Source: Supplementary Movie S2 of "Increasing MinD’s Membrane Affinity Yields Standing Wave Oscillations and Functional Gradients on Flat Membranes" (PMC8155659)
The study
The authors rebuild the E. coli Min system without cells, from purified MinD (an ATPase that binds membrane through a C-terminal amphipathic helix) and MinE (which stimulates MinD's ATPase), with ATP, on a flat supported lipid bilayer (DOPC/DOPG 70:30) under still buffer. They alter MinD's membrane-targeting helix and look at how the proteins organise on the membrane.

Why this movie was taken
It shows one sample with the mutant MinD Ins3, which has three extra amino acids (AKI) adding one turn to the helix, together with C-terminally His-tagged MinE (MinE-His). MinD Ins3 is at 250 nM (20% eGFP-labelled, green) and MinE-His at 1 µM (10% Alexa647-labelled, red). Single panel, merged channels, confocal fluorescence of the membrane; no cells are present. The printed clock runs from 00:00 to 10:00 min over 301 frames, so about 2 s per frame; time since the proteins were mixed is not stated. Scale bar 50 µm.

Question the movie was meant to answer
How are MinD Ins3 and MinE distributed across the membrane, and does this change over time, and where?

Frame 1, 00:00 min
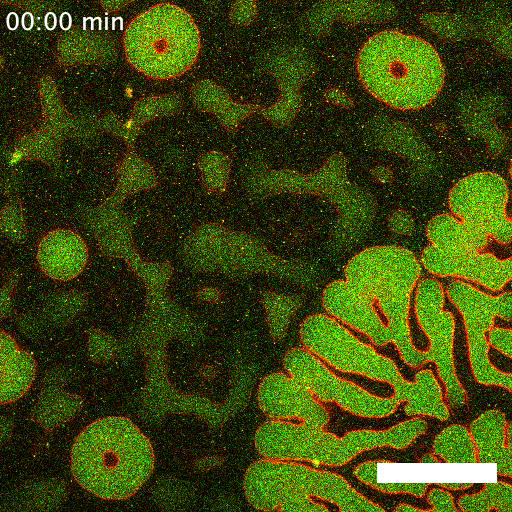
Purified MinD Ins3 and MinE-His have sorted themselves into sharply bounded, protein-rich domains on a lipid bilayer, with no cell to guide them. Normally MinD dimerises on ATP and inserts its C-terminal amphipathic helix into the membrane, where it recruits more MinD. MinE binds this MinD, triggers ATP hydrolysis and releases it, then can linger briefly and catch neighbouring MinD. In other work, this recruitment and release, with diffusion and nucleotide exchange in the buffer, gives travelling waves or standing patterns. Ins3 adds a turn to the helix, which probably strengthens membrane binding and slows release; the experiment asks what that does to the pattern.

Two states coexist here. MinD densely and evenly fills several discs roughly 20–35 µm across and one large lobed domain cut by MinD-poor clefts. MinE is enriched in a thin line along their edges, including the small central holes of three discs, where it probably strips MinD and limits spreading. Elsewhere MinD forms dimmer, soft-edged patches with only faint MinE borders, between nearly bare membrane. These could be a weaker, moving pattern or domains just forming. A single frame cannot show which regions turn over or whether the sharp domains are growing.

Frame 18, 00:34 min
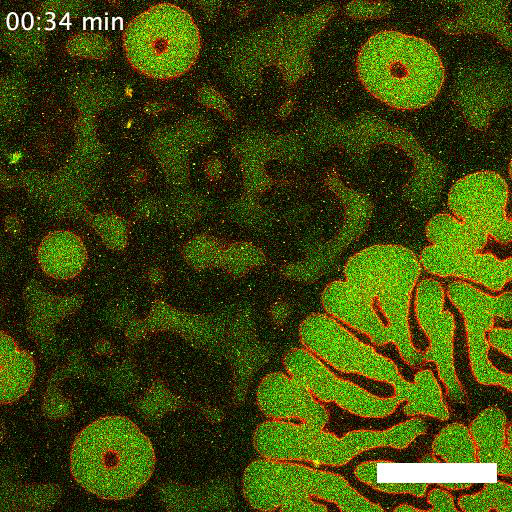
The two states now separate by their dynamics: the weak MinD pattern turns over within tens of seconds, while the dense domains hold their outlines almost exactly. In the weak pattern, MinD patches shrink from their edges inward behind sharpening MinE rims. One compact patch drops from about 13 to 7 µm wide, a neighbour dwindles to a small MinE-rich remnant, and a bridge between patches thins until it is gone. Meanwhile, diffuse MinD fills membrane that was bare at the start. MinE is probably stripping MinD at the rims, and released MinD rebinds elsewhere after exchanging nucleotide in the buffer. This favours a moving pattern over dense domains just forming.

The dense domains keep their MinE borders without being eaten inward, so MinE at an edge is not enough to dissolve them. Binding and release may balance there, or packed Ins3 may resist MinE. Molecules could still exchange within these fixed outlines.

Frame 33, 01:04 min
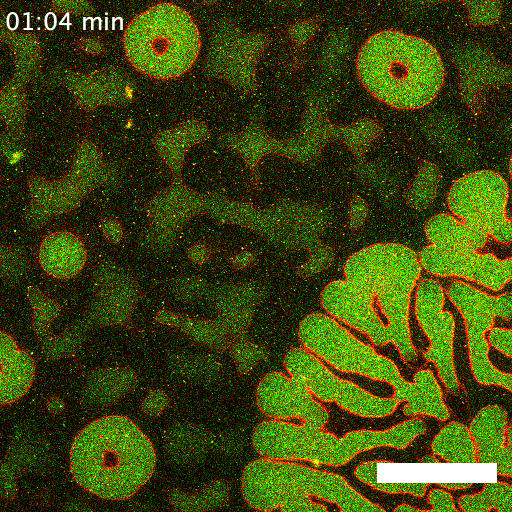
The weak pattern now shows most of its cycle: MinD spreads diffusely over depleted membrane, gathers into bounded patches, then erodes from the rims. A two-lobed patch about 33 µm long pinches at its waist, separates by about 00:48, and leaves two MinE-rimmed spots roughly 8 µm wide. Its edges retreat at about 0.1 µm/s. A smaller MinE-rich remnant fades completely, so these spots are a late stage of removal. Narrow MinD bridges go first, probably because MinE strips them from both sides.

Meanwhile, MinD builds up between older patches into a broad, faint band with little MinE at first; MinE borders become visible along it later. This delay fits MinD binding first and MinE following. The membrane around the vanished remnant stays bare, perhaps because lingering MinE delays rebinding.

The dense domains keep their general form beside this turnover, but not exactly: outer lobe tips have advanced about 1 µm since 00:00, while the small solid disc has narrowed by about as much. Two states therefore share one buffer, one renewed quickly and one changing far more slowly.

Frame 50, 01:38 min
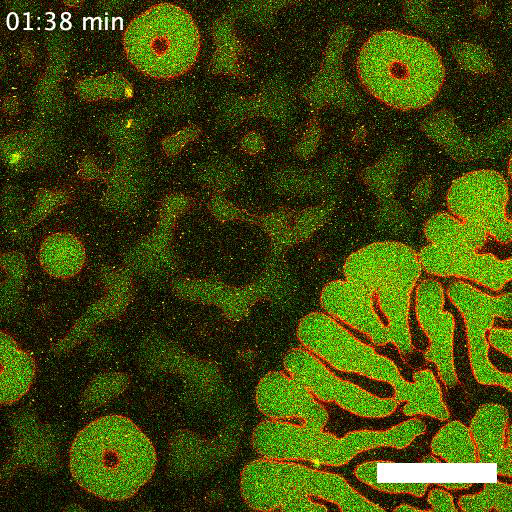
The weak MinD pattern is now cycling out of step from place to place: patches that were mature are being cleared, while the band that was accumulating a half-minute ago is itself eroding. The two small MinE-rimmed spots vanish by about 01:20, MinD first, leaving a brief faint MinE haze. This fits MinE outlasting the MinD it releases; in other work MinE dimers linger on the bilayer after MinD leaves (PMC6803595). Above them, the linked patches lose their bridges and become separate MinE-bordered islands.

The broad band gains MinE along its edge, thins and breaks by about 01:32. Diffuse MinD meanwhile fills the membrane beyond it, which had been bare at 01:04. MinD also extends around the cleared area, nearly enclosing it, but its centre stays empty. Residual MinE, too sparse to see clearly, may delay rebinding there; a lack of nearby bound MinD to recruit more could also contribute.

The dense domains change slowly but in consistent directions: outer lobe tips are about 1–2 µm beyond their 00:00 positions, the holes in the upper discs have widened by about 1 µm, and the small solid disc has lost about 1 µm of diameter. They are therefore gaining and losing MinD too; whether it comes from the weak patches cannot be seen.

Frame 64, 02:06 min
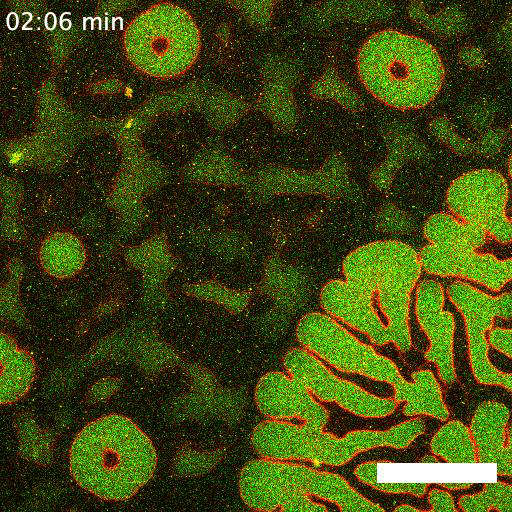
The weak MinD pattern is swapping places with its own gaps: membrane that carried patches is cleared, and membrane between them fills. The MinE-bordered islands near the centre lose nearly all their MinD by about 01:52, leave a MinE-rich haze, and are bare by 02:02. Diffuse MinD in the adjacent gap thickens meanwhile and joins into a band about 70 µm long, with MinE now faintly tracing its edges.

The clearing that stayed empty at 01:38 is now regaining MinD. A faint patch appears near its centre from about 01:56, separate from the surrounding MinD, which is itself breaking up. This weakens the idea that the clearing stayed empty for want of bound neighbours. MinD probably lands from the buffer once residual MinE falls low enough, then recruits more, although binding too sparse to see could have seeded it.

The dense domains do not join this cycling, but they are not static. Outer lobes creep outward at roughly 0.4–1 µm per minute, while the hole in the upper disc beside the weak pattern has widened from about 5.5 to 7 µm since 00:00.

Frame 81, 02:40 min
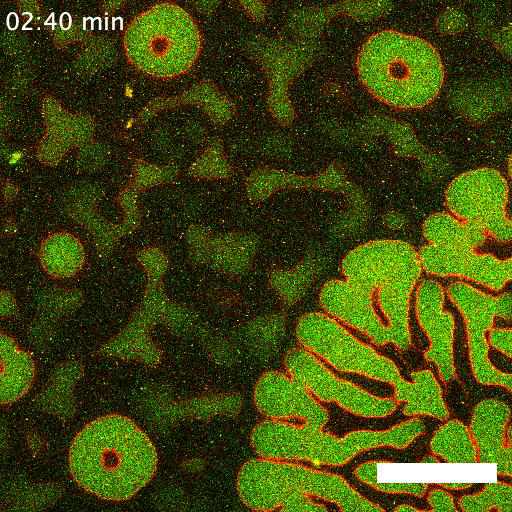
The weak MinD pattern has completed one cycle and is rebuilding where it stood at the start. The 70 µm band splits by about 02:24, and its far part with a diffuse hook nearly repeats a MinD band and hook present at 00:00. Patches and gaps thus exchange about every 75–80 s and return after about 2.5 min, as in a standing wave.

Within patches, one flank erodes behind a MinE rim while another spreads as diffuse, MinE-poor MinD, so territory moves by loss and gain instead of sideways transport. Near the small solid disc, a patch and the band below it join by about 02:18; MinE-lined edges squeeze the link into a neck while a diffuse arm grows from the junction toward the lobed domain. A bar about 26 µm long shrinks to a MinE-rich remnant by 02:34 and a faint haze by 02:40, while MinD thickens beside it, probably where MinE is low.

Several outer lobes are now about 1.5–3 µm beyond their 00:00 positions, which is slow growth. The small disc has shrunk from about 19 to 17 µm.

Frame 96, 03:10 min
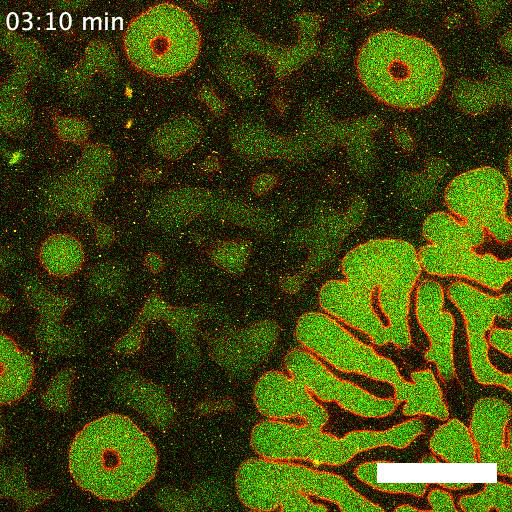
The weak MinD pattern completes another exchange of patch and gap, and each new patch assembles between the dying ones. The MinE-bordered bar near the centre, apparently a piece of the 70 µm band, loses its middle by about 02:50. One end is nearly gone by 03:10 and the other is a 10 µm remnant, so this MinD lasted roughly a minute. The neck near the small disc also breaks by about 03:00, stranding a small MinE-rimmed spot.

Faint MinD appears on both sides of the bar while it still stands, then thickens into bands about 55–60 µm long. MinD in the former clearing condenses into a 20 µm patch, now faintly edged by MinE. Assembly therefore overlaps with removal, probably because MinD released at the remnants rebinds from the shared buffer wherever MinE is scarce.

The dense domains continue to remodel slowly: outer lobe tips are now roughly 2–3.5 µm beyond their 00:00 positions, while the small solid disc keeps narrowing, to about 17 µm. Dense MinD is being gained in some places and lost in others.

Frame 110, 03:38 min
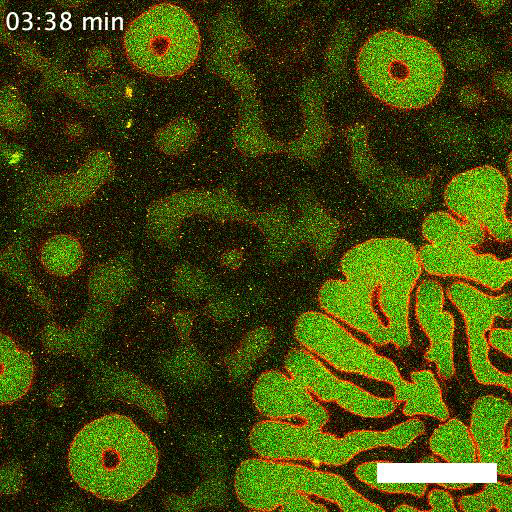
The weak MinD pattern is turning over again, and new MinD now assembles at a distance from the patches being dissolved. The 10 µm remnant of the bar is all but gone by about 03:24, and a neighbouring MinE-rimmed patch shrinks from about 15 to 9 µm. The band above that patch bends into an arc around it: its end extends while its inner flank is cut back behind a sharpening MinE edge. Between arc and remnant the membrane stays nearly bare, as expected if lingering MinE there still suppresses rebinding.

Farther out, faint MinD spots appear separately by about 03:14 and thicken in place, which fits landing from the buffer followed by local recruitment. The branched MinD beside them loses its arms first and breaks into small pieces, again with narrow parts going first. A broad patch near the large domain is meanwhile trimmed to a MinE-edged bar.

The dense discs are diverging: since 00:00 the lower one has widened by about 3 µm while the small solid one has lost about 3 µm. Lobe tips are 2–4 µm further out.

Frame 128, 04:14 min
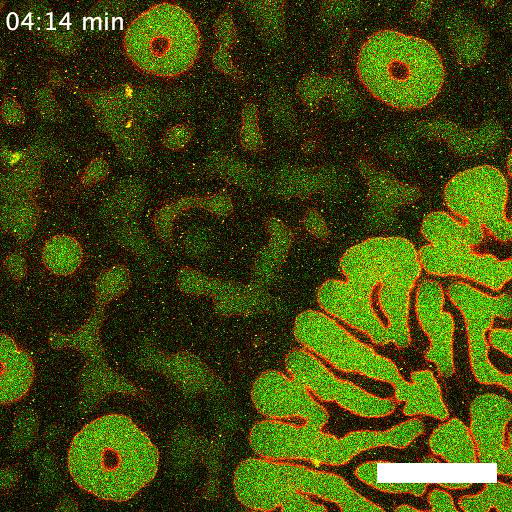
The weak MinD pattern goes through another exchange of patch and gap, this time beginning to refill a space just cleared by MinE. The small remnant inside the MinD arc fades by about 03:56, and faint MinD appears within the arc by about 04:08, some 15 µm to one side of the remnant's site. That offset fits lingering MinE delaying rebinding where removal ended last.

The arc's link to neighbouring MinD breaks by about 03:50, and it thins to a MinE-edged crescent. Above it, a U-shaped band loses its base first; one arm dwindles to a trace while the other persists as a MinE-rimmed bar. Diffuse MinD fills the membrane between U and arc. Below, separate MinD spots merge into a band roughly 38 µm long, which then gains MinE borders.

Among the dense domains, lobe tips are now about 2.5–4 µm further out than at 00:00, while the outline of one upper disc has stayed in place; this is growth, not drift. The other upper disc, beside the weak pattern, loses MinD from inside: its hole has widened from about 5.5 to 8 µm.

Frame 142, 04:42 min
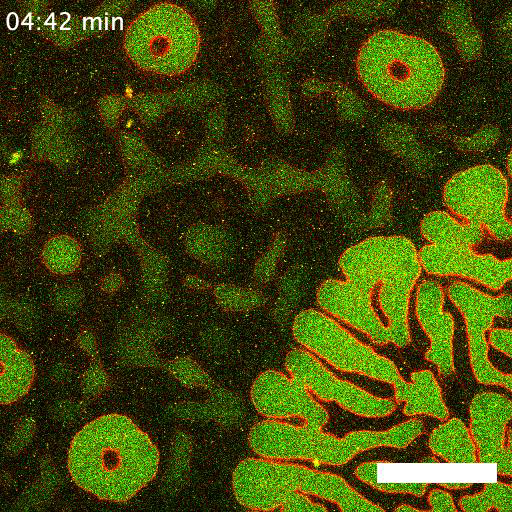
The weak MinD pattern has changed from isolated patches into a connected network, as patches that assembled in the gaps meet while the older ones dissolve. Diffuse MinD thickens between the dying patches, and by about 04:38 it forms a branched band spanning roughly 100 µm. The band curves around two cleared areas, both sites of recent MinE-edged removal. The crescent broke through its middle and was gone by about 04:38, and a 12 µm spot faded to a trace over the same period. MinE now begins to trace the network's edges facing these clearings, so it may be eroded next.

Within the larger clearing, the faint MinD has grown into a patch about 20 µm wide, yet the crescent's own site remains bare. This again fits lingering MinE delaying rebinding. The 38 µm band below has meanwhile been cut into separate pieces.

The dense domains keep changing at their own pace. The small disc, partly flanked by the network, is down to about 15 µm, and the hole of the upper disc beside the weak pattern has crept toward its outer edge, thinning the wall there from about 10 to 6 µm since 00:00.

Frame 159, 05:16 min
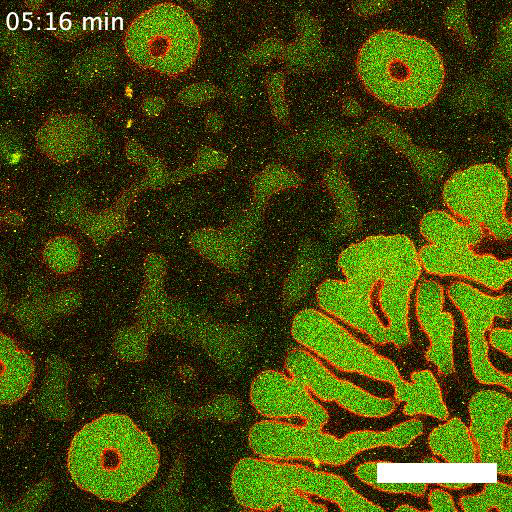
A dense disc is being hollowed toward rupture while the weak MinD network is cut apart. In the upper disc beside the weak pattern, the hole expands off-centre as the adjoining outer edge draws in, so the wall between them is now only about 4–5 µm thick, from about 10 µm at 00:00. MinE lines both faces and probably erodes MinD from each side. The small solid disc is also down to about 15 µm, while outer lobes are 3–5.5 µm further out.

The network breaks along its MinE-lined edges, as expected from the borders seen at 04:42. Its descending arm separates near the small disc by about 05:00, and its long upper band breaks soon after. Narrow links again fail first. The detached arm joins a diffuse MinD patch, then a separately thickening spot by about 05:10, making a three-armed structure. The 20 µm patch in the clearing gains MinE on one flank while diffuse MinD spreads from the other and reaches a network fragment. Connections therefore form at young, MinE-poor fronts and break at older, MinE-rich edges. Nearby, a MinE-rimmed patch shrinks from about 22 to 7 µm.

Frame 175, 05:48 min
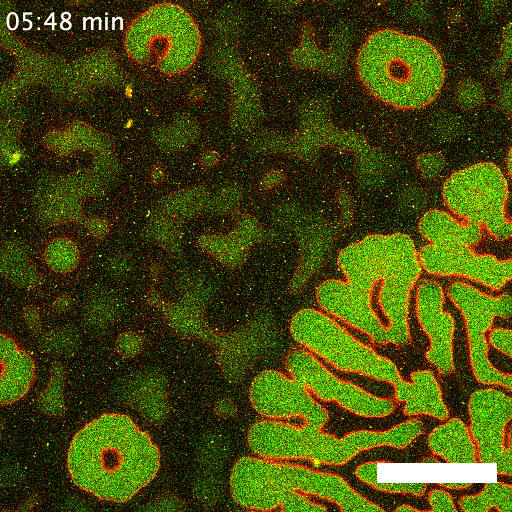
A dense MinD domain has now opened. The upper disc beside the weak pattern loses the last of its thinned wall between about 05:28 and 05:46, joining its central hole to the outside and leaving a C shape lined with MinE. The wall had narrowed steadily from about 10 µm at 00:00 to 3–4 µm just before it failed, with the hole expanding and the outer edge retreating at the same place. This supports MinE erosion from both faces; the quick final step may be cooperative loss once the remaining strip was thin. Packed Ins3 is therefore not immune to removal, only slow. The result resembles the large domain's clefts, which might arise similarly.

The weak pattern continues its exchange. The branched MinD in the centre breaks at its links by about 05:32 and dwindles to MinE-rich spots. Beside them, diffuse MinD thickens into an arc around an older patch, keeping a depleted gap between. The three-armed structure loses its upper arm and sheds a spot.

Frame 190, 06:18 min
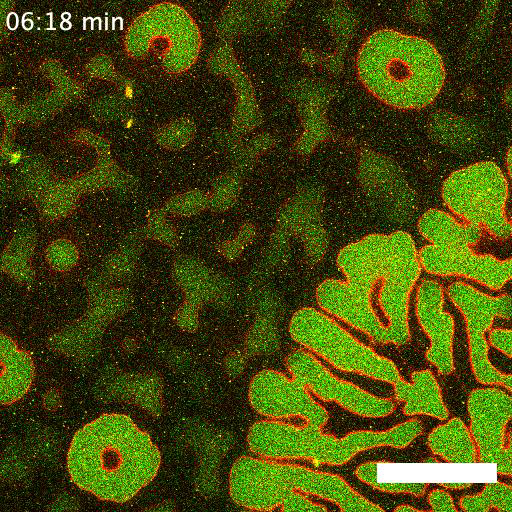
The dense upper disc keeps losing MinD at its breach: the opening widens to about 10 µm, mostly because one lip of the C retreats, and the disc loses about 5% of its area in half a minute. Continued retreat suggests that packed Ins3 is less stable at the exposed tips, where MinE can reach it from several sides. The small solid disc also shrinks, to about 13–14 µm, while the lower disc's growth has nearly stopped and lobe tips still advance by less than 1 µm.

In the weak pattern, the MinD arc ages from diffuse to MinE-bordered while the patch it surrounds is cut to a MinE-rimmed bar about 18 µm long. Its lower end briefly bridges to a neighbouring patch around 06:08, but the link is lost by 06:18. The small MinE-rich remnants nearby vanish by about 06:04.

Meanwhile, separate diffuse MinD spots merge into a band roughly 55 µm long beside the small disc, with little MinE yet. That is probably rebinding from the buffer followed by recruitment. Neighbouring sites are thus at different stages, though they share a cycle of about 2.5 min.

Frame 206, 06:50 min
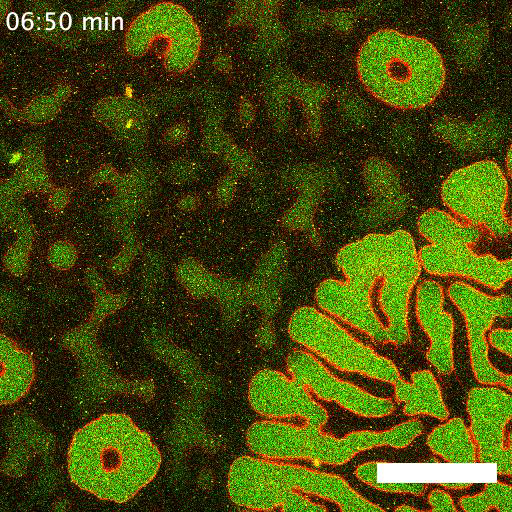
The weak MinD pattern is dissolving one generation of patches while another assembles in the gaps between them. The long band beside the opened disc thins along its MinE-lined flanks, breaks, and by 06:50 survives as two small spots. A two-lobed MinE-rimmed bar loses its MinD by about 06:30, leaving a faint MinE haze, and the nearby chain of patches fragments from one end.

Yet the other end of that chain meets diffuse MinD spreading through the gap, making a new diagonal band by about 06:44. Near the lobed domain, two branches likewise join into a V about 45 µm wide. The band beside the small disc gains MinE and narrows as its lower end connects to a neighbouring patch. The same MinD structure can thus grow at one end and be removed at another, probably depending on local MinE.

The upper disc's opening reaches roughly 11 µm, and its former hole is now an open notch; MinD is lost steadily here, without sudden collapse. In the lobed domain, the bridge holding an upper lobe is almost severed by 06:50, as a widening cleft meets an outer MinE-lined slit.

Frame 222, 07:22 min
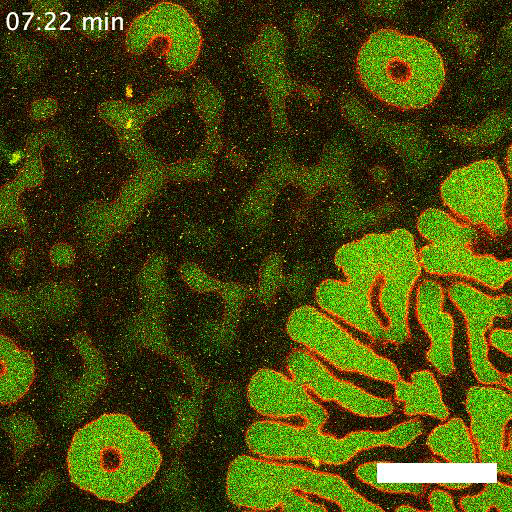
The weak MinD pattern now builds a nearly closed ring around membrane that MinE has just cleared. A MinE-rimmed spot at the ring's centre fades by about 07:06, and surrounding patches spread and link around a bare area roughly 25 µm wide. MinE then traces parts of the ring's inner edge. The same site held a fading spot inside surrounding MinD near 04:38, one cycle of about 2.5 min earlier, so centre and surround alternate in place. MinD probably joins where MinE is scarce, while MinE lingering around the dying spot keeps rebinding at a distance.

Nearby, diffuse MinD arches around a branch whose stem is being eroded; by 07:22 only a MinE haze marks that stem. The V near the lobed domain thins at its junction and splits, while the band beside the lower large disc shrinks to a crescent.

The dense domains lose MinD at several places. The C-shaped disc loses another few per cent of its area, so retreat has slowed but not stopped. The small solid disc shrinks to roughly 10–12 µm, and an upper lobe separates from the large domain by about 07:04, joining two clefts.

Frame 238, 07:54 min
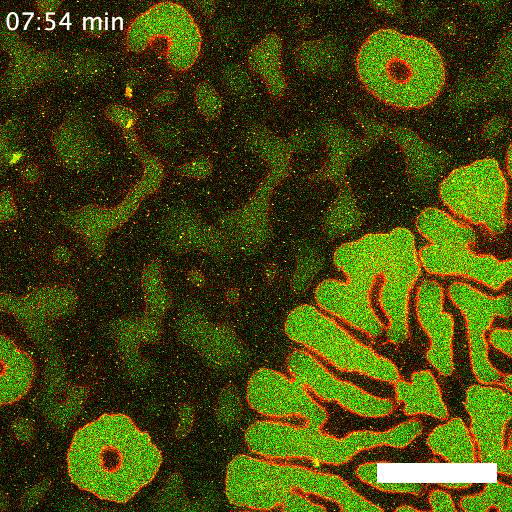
The weak MinD pattern dissolves the ring it had just built and starts the same arrangement around another depleted site. MinE-lined parts of the ring thin and break by about 07:38; by 07:54 only a narrowed diagonal band and a few separate patches remain. Outside it, diffuse MinD condenses into a patch about 20 µm wide. Near the lobed domain, a MinE-rich remnant fades by about 07:38, and MinD then arches over the bare membrane around it. This repetition supports residual MinE delaying rebinding where removal ended last.

A branched patch shows loss and gain within one structure: its arms separate and shrink to MinE-rich spots about 5 µm wide, while its MinE-poor lower end grows into a diffuse patch about 30 µm long. Released MinD probably rebinds there through the buffer.

The small solid disc, dense at the start, collapses to a dim MinE-rimmed spot less than 10 µm wide that now looks like a dying weak patch. Its loss quickens as it gets smaller, as expected if MinE removes MinD from an edge that grows relative to the area it encloses. The C-shaped disc keeps losing MinD slowly, about 2% of its area.

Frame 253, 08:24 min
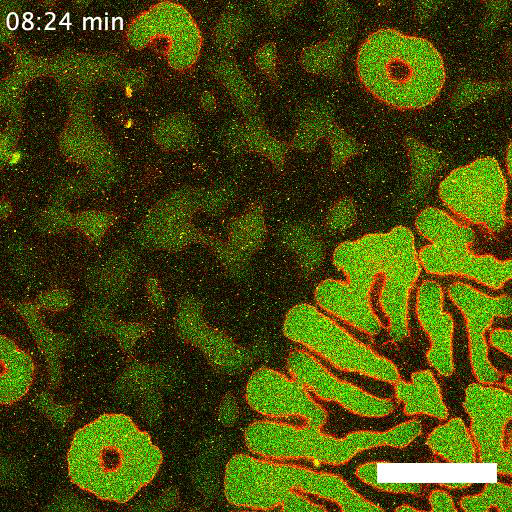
A dense domain disappears completely: the last MinD of the small solid disc fades to background by about 08:15, leaving a faint MinE haze. A disc about 19 µm wide at 00:00 has thus been removed from its rim inward, the same order as in weak patches but over eight minutes instead of about one. The C-shaped disc also loses about 3% of its area.

The weak pattern replaces another generation of patches. The diagonal band loses its upper link by about 08:00, thins along its MinE-lined flanks and breaks; by 08:20 its upper end is a MinE-rich haze, and a nearby spot has almost vanished. Between these dying pieces, faint MinD thickens in place into a rounded patch about 17 µm wide, with little MinE. That fits landing from the buffer followed by local recruitment.

Below, the branch feeding a broad MinD patch breaks by about 08:14, while the patch's diffuse flank spreads and hooks around a bare notch. MinE then traces the notch, which widens as the base beneath it narrows. Near the opened disc, a new MinD band skirts a shrinking MinE-rimmed patch and joins the central MinD.

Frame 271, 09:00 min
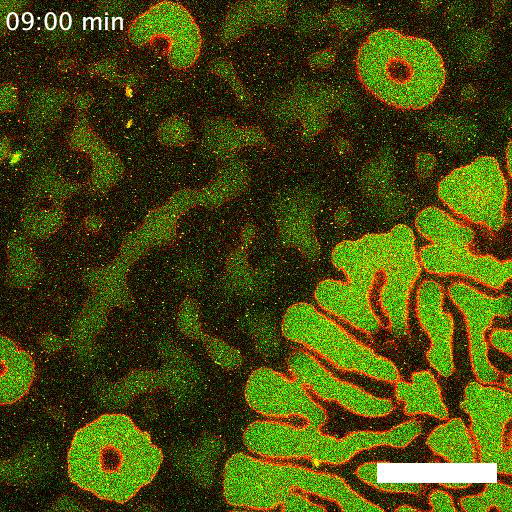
The weak MinD pattern links separate young patches into one long band, which then comes under MinE control within about 20 s. The broad patch first loses its notch-side arm by about 08:30. Its opposite flank then meets the faint MinD that had thickened in the gap, and by about 08:42 they form a band roughly 100 µm long. This band runs between two sites where MinE-rich remnants are fading, as expected if MinD accumulates where MinE is lowest. MinE traces both flanks by 08:54, and the band narrows and sharpens.

The rounded patch that assembled in place has also aged: it gains a MinE rim and shrinks from about 17 to 14 µm. A nearby bar is pinched to a thin neck. Faint MinD meanwhile returns to the cleared area beside the band, some 15 µm from a spot that vanished around 08:40, repeating the offset rebinding seen before.

The site of the lost small disc is nearly free of MinD. The C-shaped disc's arm retreats further, taking about 2% of its area, while the remaining large discs keep their outer outlines and several lobe tips advance by another 0.3–0.8 µm.

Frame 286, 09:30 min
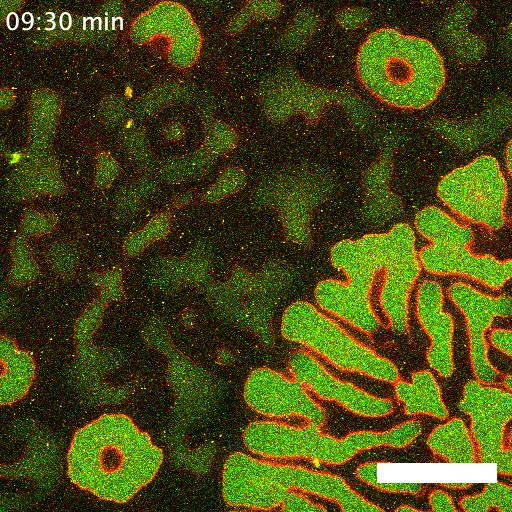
The weak MinD pattern now forms its clearest target: a shrinking patch, a MinD-poor moat and a new MinD ring. The rounded, MinE-edged patch falls from about 14 to 8 µm wide. Faint MinD segments appear around it by about 09:16, thicken in place and nearly encircle it by 09:30, partly joining an older patch. The moat is roughly 8 µm wide and reaches beyond the patch's former edge, so inhibition extends past membrane just stripped. MinE diffusing outward on the membrane probably contributes; released MinD must also exchange nucleotide before rebinding. The ring lies where one stood near 07:10, about one cycle ago, so centre and surround are alternating in place, a standing-wave behaviour.

The long band ages as expected from its MinE borders. It breaks at its narrow links between about 09:24 and 09:30, leaving MinE-rimmed bars joined only by MinE haze. The pinched bar nearer the lobes splits by 09:16 and dwindles to two MinE-rich spots, while diffuse MinD spreads on either side.

The C-shaped disc loses about 5% more of its area from its shortening arm. Faint, soft-edged MinD begins to assemble where the small disc had been.

